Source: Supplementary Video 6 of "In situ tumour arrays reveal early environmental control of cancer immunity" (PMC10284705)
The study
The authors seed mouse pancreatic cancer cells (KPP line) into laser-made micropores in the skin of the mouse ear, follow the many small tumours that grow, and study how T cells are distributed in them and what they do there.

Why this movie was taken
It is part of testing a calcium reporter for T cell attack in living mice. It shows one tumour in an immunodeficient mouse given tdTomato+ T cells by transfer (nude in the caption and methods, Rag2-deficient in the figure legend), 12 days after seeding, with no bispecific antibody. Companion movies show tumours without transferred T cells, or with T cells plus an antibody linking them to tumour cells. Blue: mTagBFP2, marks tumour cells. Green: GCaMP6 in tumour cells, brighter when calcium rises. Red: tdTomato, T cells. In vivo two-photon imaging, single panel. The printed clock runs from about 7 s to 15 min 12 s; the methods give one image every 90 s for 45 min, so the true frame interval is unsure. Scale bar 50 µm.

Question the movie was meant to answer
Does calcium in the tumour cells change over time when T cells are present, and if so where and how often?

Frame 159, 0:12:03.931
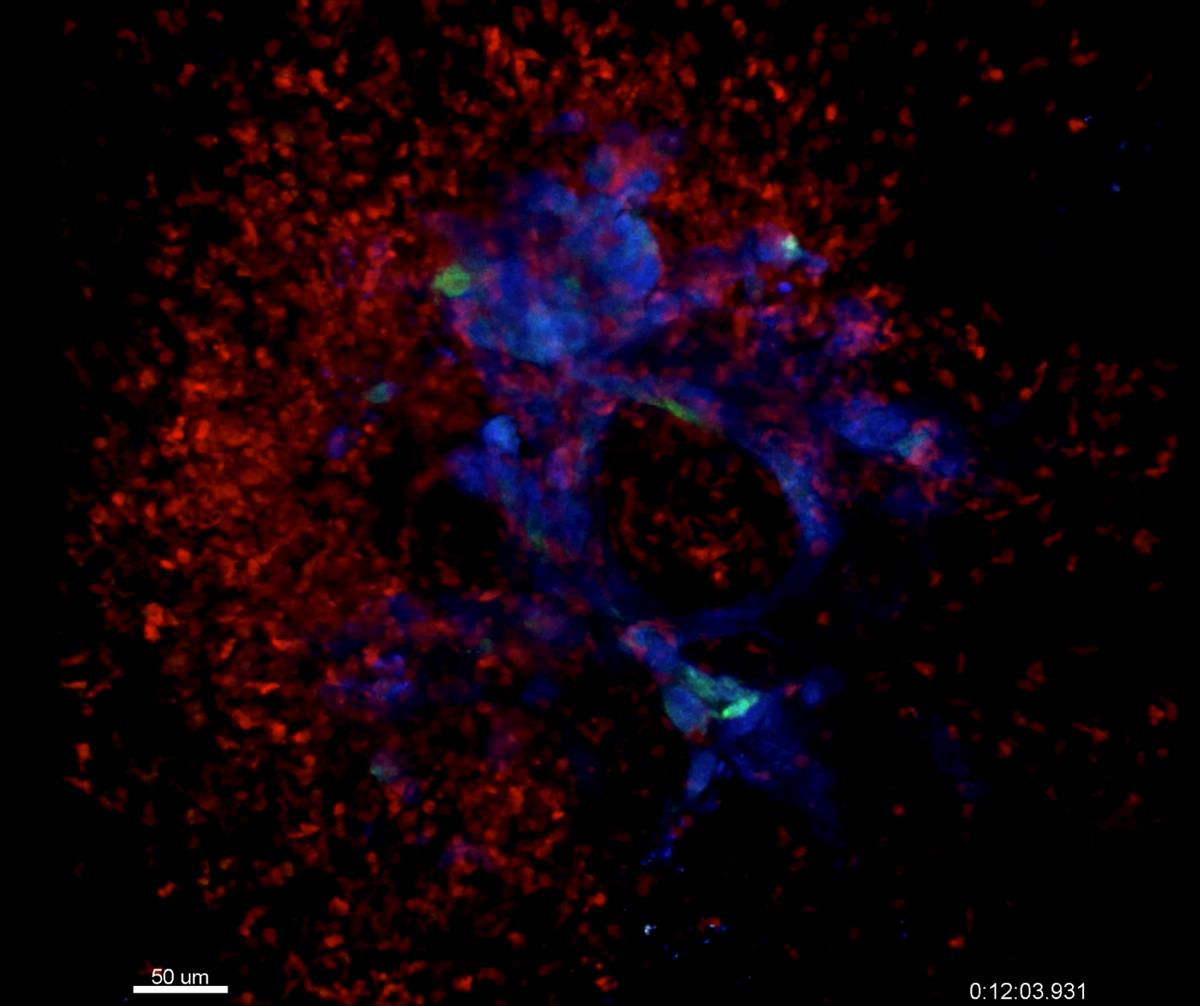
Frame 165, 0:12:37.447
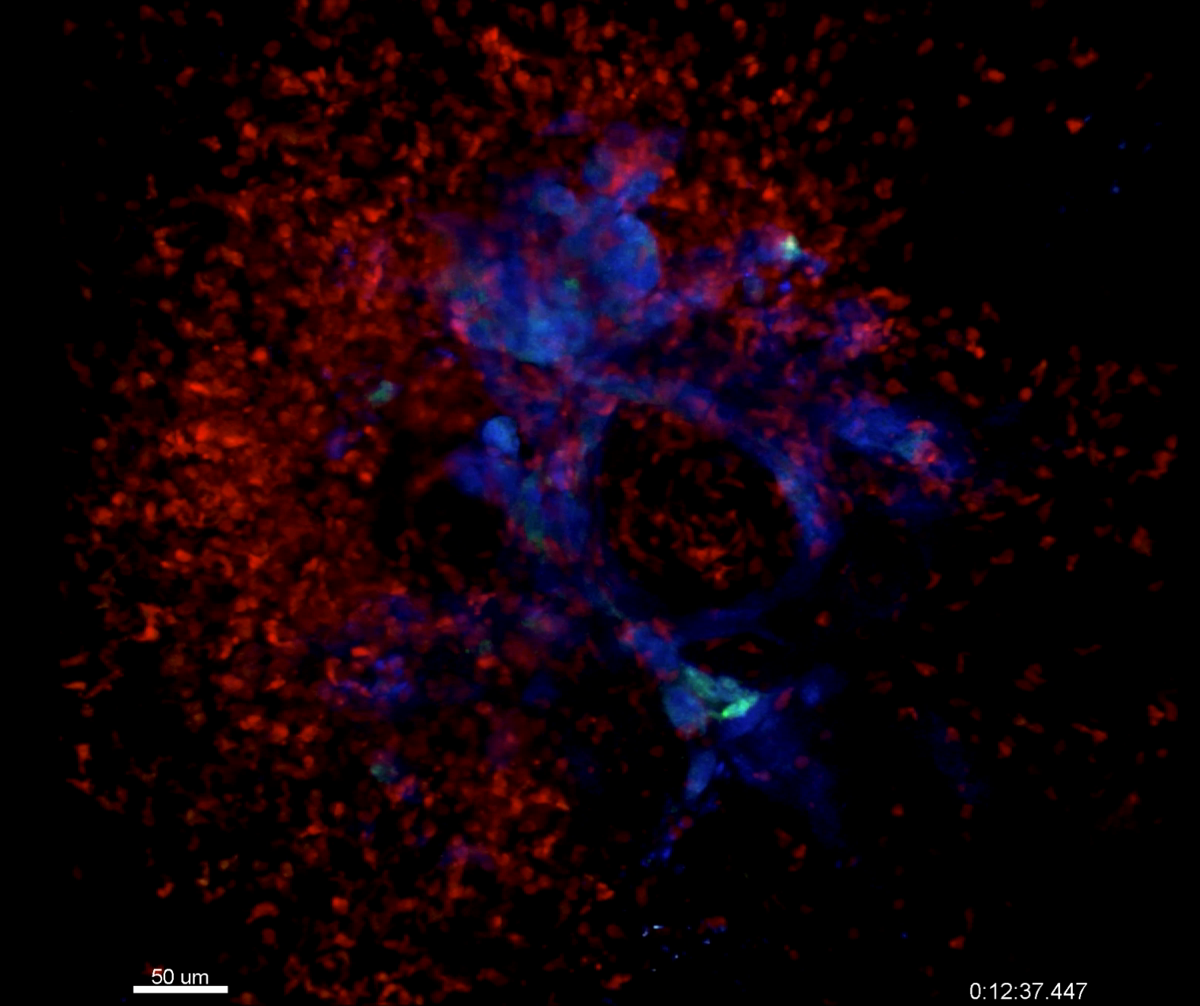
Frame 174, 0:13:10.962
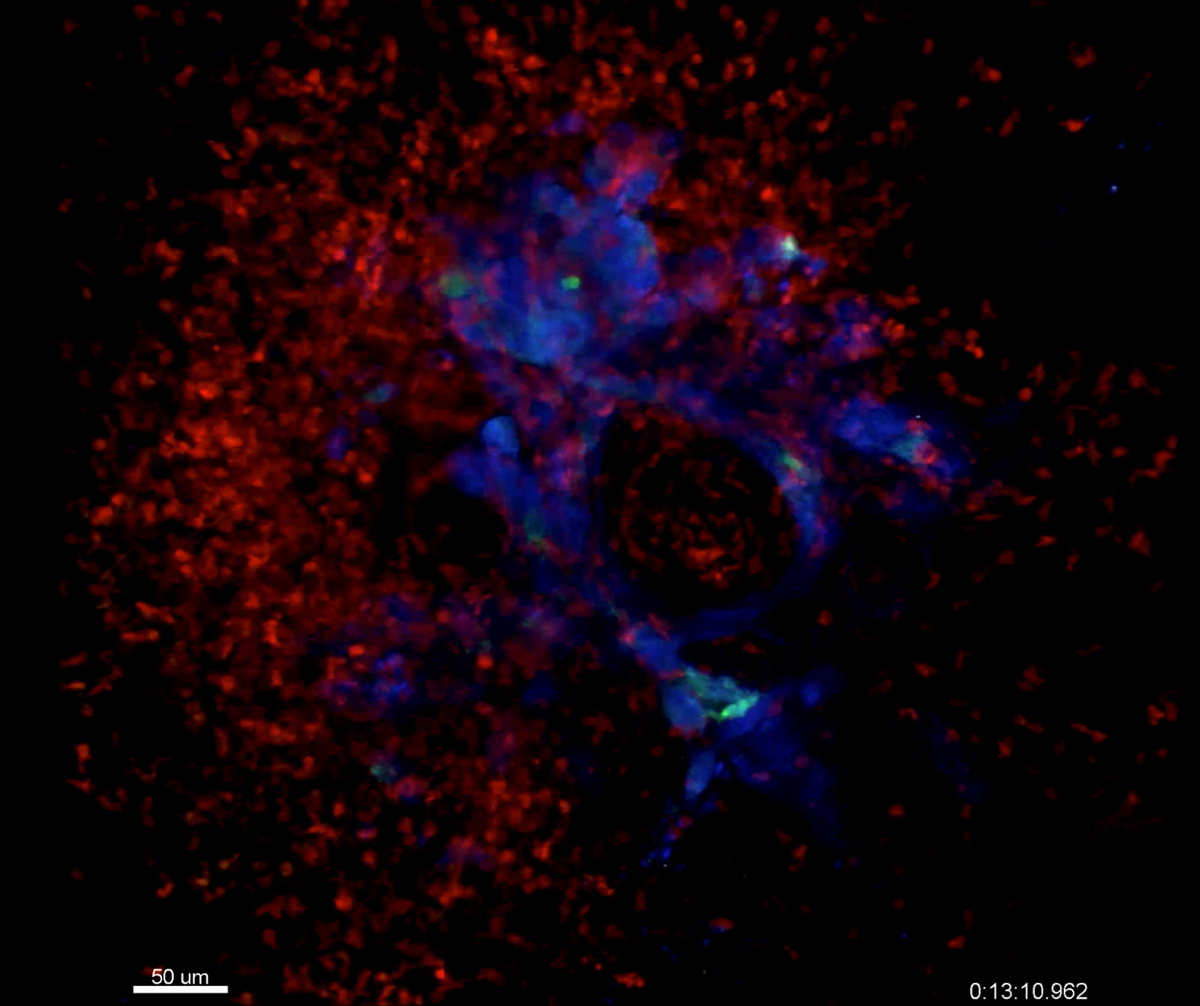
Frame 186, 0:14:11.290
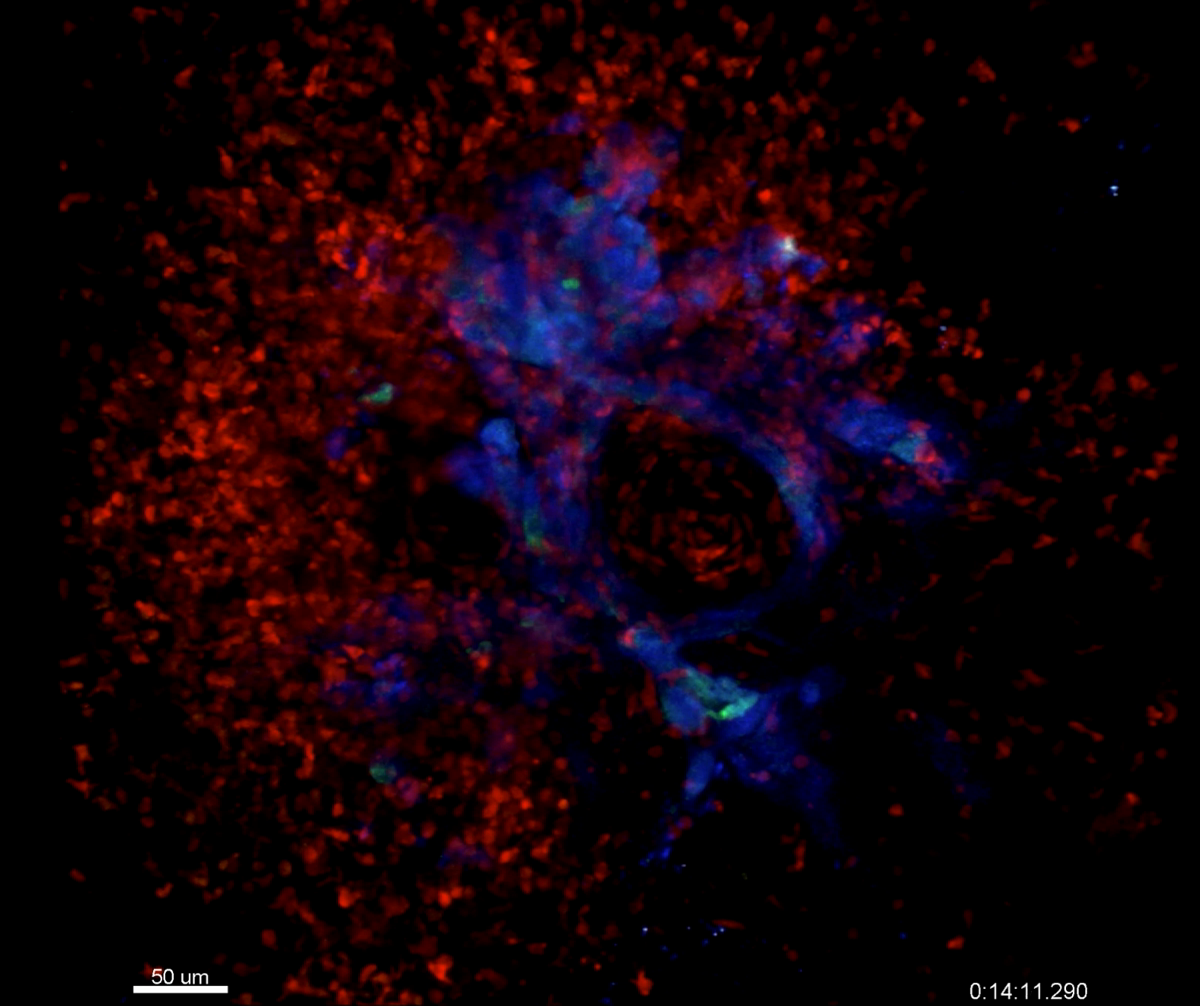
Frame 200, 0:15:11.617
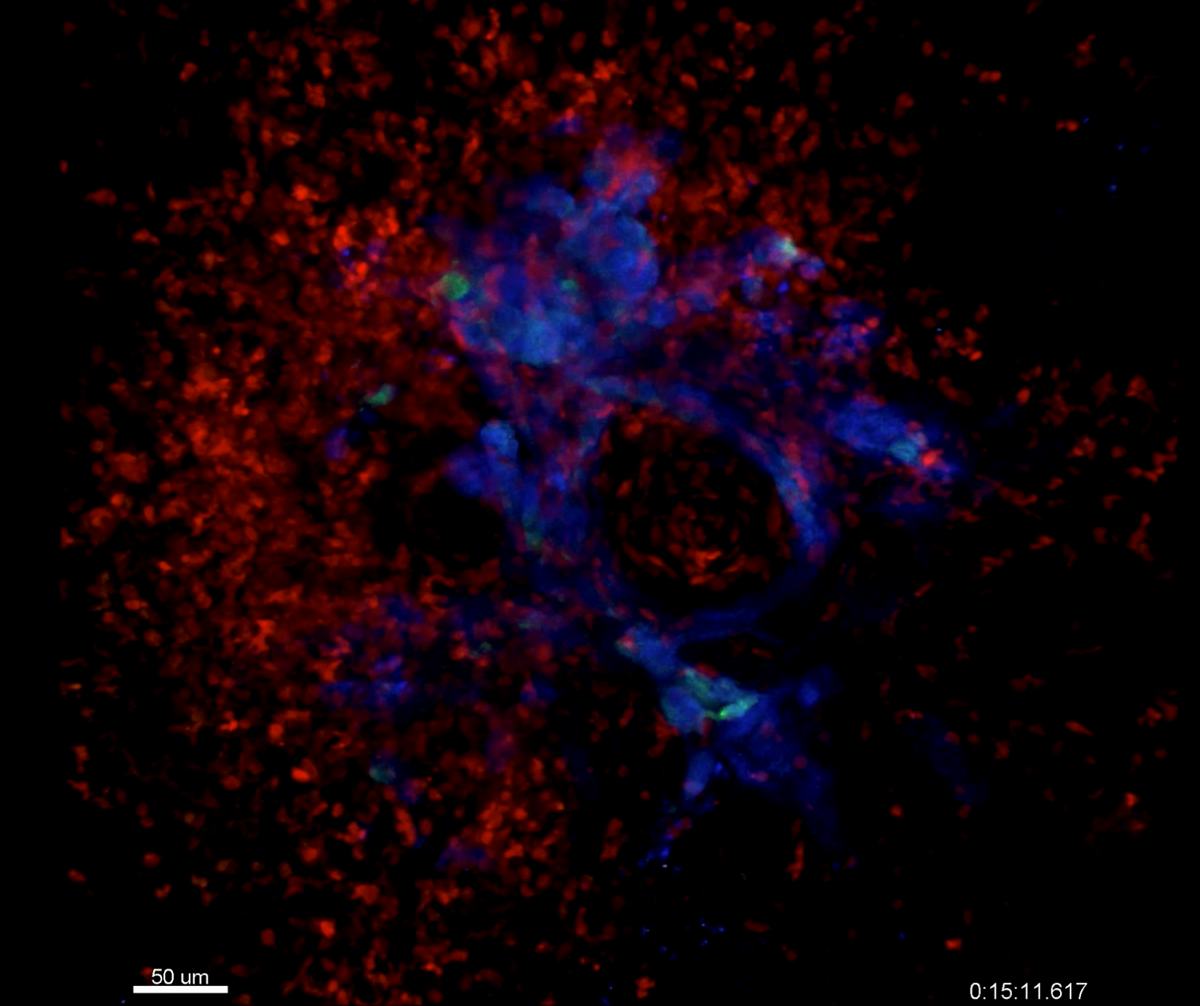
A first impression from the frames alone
T cells gather around a small, GCaMP6-dark tumour remnant late in the movie. Seen: only scattered T cells and a tiny mTagBFP2 speck occupy this spot early. From about 12:03 a group of T cells grows brighter and denser there. By 13:51-15:11 it is the most conspicuous local T cell cluster on the flank, although tdTomato dims over much of the flank. Several small mTagBFP2 pieces lie within it and show no clear GCaMP6. The notes do not describe this. Known: T cells can cluster or swarm at antigen-bearing or damaged cells. Inference: T cells may be converging on a dying or already lysed tumour cell that can no longer report calcium. If so, calcium rises miss some attack sites. T cells entering the imaged depth is the main alternative.

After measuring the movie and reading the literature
Late T cell knot is ordinary local reshuffling
A small knot of T cells does brighten late in this movie beside tumour-coloured pieces, but the pieces were there from the first frame and at least seven other spots in the same tissue brighten as strongly, five of them with no tumour colour nearby, so the knot is no evidence of T cells gathering on a dying tumour cell.

A reader saw T cells massing late in this movie around small tumour-coloured pieces outside the nest and suggested convergence on a dying or lysed tumour cell that can no longer report calcium. That needs tracks, depth and a death marker. None can be had from this projected movie, so cause is untested; what can be tested goes against it.

The late knot is real at one site. Red signal within about 15 µm rises by half from frame 154 to 187 while the surroundings stay level or dim, and bright cells go from one to five.

The surrounding story fails. The spot was as crowded at frames 42-58, with eight or nine bright cells at 54-58, then thinned and refilled; the number of all red peaks does not rise late. The pieces are not new debris: speck, body and strand are in frame 1 and persist, with slightly more area. Video 7 shows the same tumour after the bispecific antibody, and a corresponding patch remains, tethered to the nest, with T cell contrast falling from 1.37 to 0.87 (approximate match). Green relative to blue is close to quiet nest tissue, so darkness to calcium means little. The bright speck may not be tumour at all: Video 5, without T cells, has many.

The deciding test asks how unusual the knot is. Seven other foci equal it in both contrast gain and excess red at some time; five of the seven have no tumour colour nearby, and six of the seven show the same slight loss around them that might suggest inward movement. Twenty-five other blue spots draw no T cells.

Measurements on the other side: the site has the largest raw rise in its own last windows, although only about fiftieth in relative rise, the rise is centred on the speck, and the annulus loses a little. Few foci equal it on strict criteria, so such knots are recurrent, not constant. Lateral drift of about 9 µm is measured, but drift in depth is inference, and the blue body brightens mostly before the red rise.

I conclude that this is most likely ordinary fluctuation of a dense infiltrate, made visible by general dimming, perhaps with cells entering in depth. A single brief gathering is not excluded. The source figures and text I opened do not discuss it. The nearest work scores contacts and death per cell, which this movie cannot. It gives no support for attacks missed by the calcium reporter.

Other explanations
1. T cells converge on or are retained at the BFP patch, about 10%. For: rise centred on it, largest raw rise in its window. Against: 5 of 7 equal foci lack BFP; 25 other spots show no gain; V7 core/ring at the matching patch 1.37 falling to 0.87 (approximate; TDB changes conditions); no excess image-to-image similarity at the site, 0.45-0.82 against field median about 0.8, a weak test without a positive control. Direct test (tracks) not possible.
2. The patch is a dying or lysed tumour cell missed by calcium, about 3%. Against: BFP persists and grows in area, and a corresponding patch remains in V7, tethered to the nest; green/blue near quiet nest tissue. No death marker: untested.
3. The bright speck is not tumour: V5, without T cells, has many blue puncta outside the tumour. Possible for the speck, unlikely for the body and strand.
4. Display or splice artefact: frames repeat and blend, about 24 clear image steps; this limits timing but cannot make one spot rise.

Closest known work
Nearest: PMC8410835 (opened, passages): several CTLs contact one tumour cell in skin, with GCaMP6s and nuclear fragmentation scored per contact. Same: multiple T cells by a target, intravital skin. Different: here no contact, hit or death is scored.
PMC7669268 (opened, passages): CTL swarming by CCL3/CCL4 over hours with tracks; here no track directions.
PMC7681101 (not opened; search abstract only): calcium and caspase sensors in liver.
PMC10284705 (source, opened): resolved tumours leave T cell clusters over days.
Left as new: nothing supported.

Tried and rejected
Tracking for convergence not attempted: at about 90 s per image (if Methods hold) expected steps exceed cell spacing. Radial mass balance: core gain about 78,000 against a 30-60 px deficit of about 25,000, slight inward shift not excluded; outer bins fall too. Falling annulus as a convergence sign: rejected as unspecific, 6 of 7 control foci. The count of 6-11 foci per window uses relative rise only and includes nest positions and overlapping windows, so the two-criterion count of 7 replaces it as the main evidence. Those 7 may include recurrence at one place: (275,155) and (285,215) are exactly 60 px apart at different times. BFP spot selection in a check is by intensity cut. V7 registration good to roughly 10-30 px.

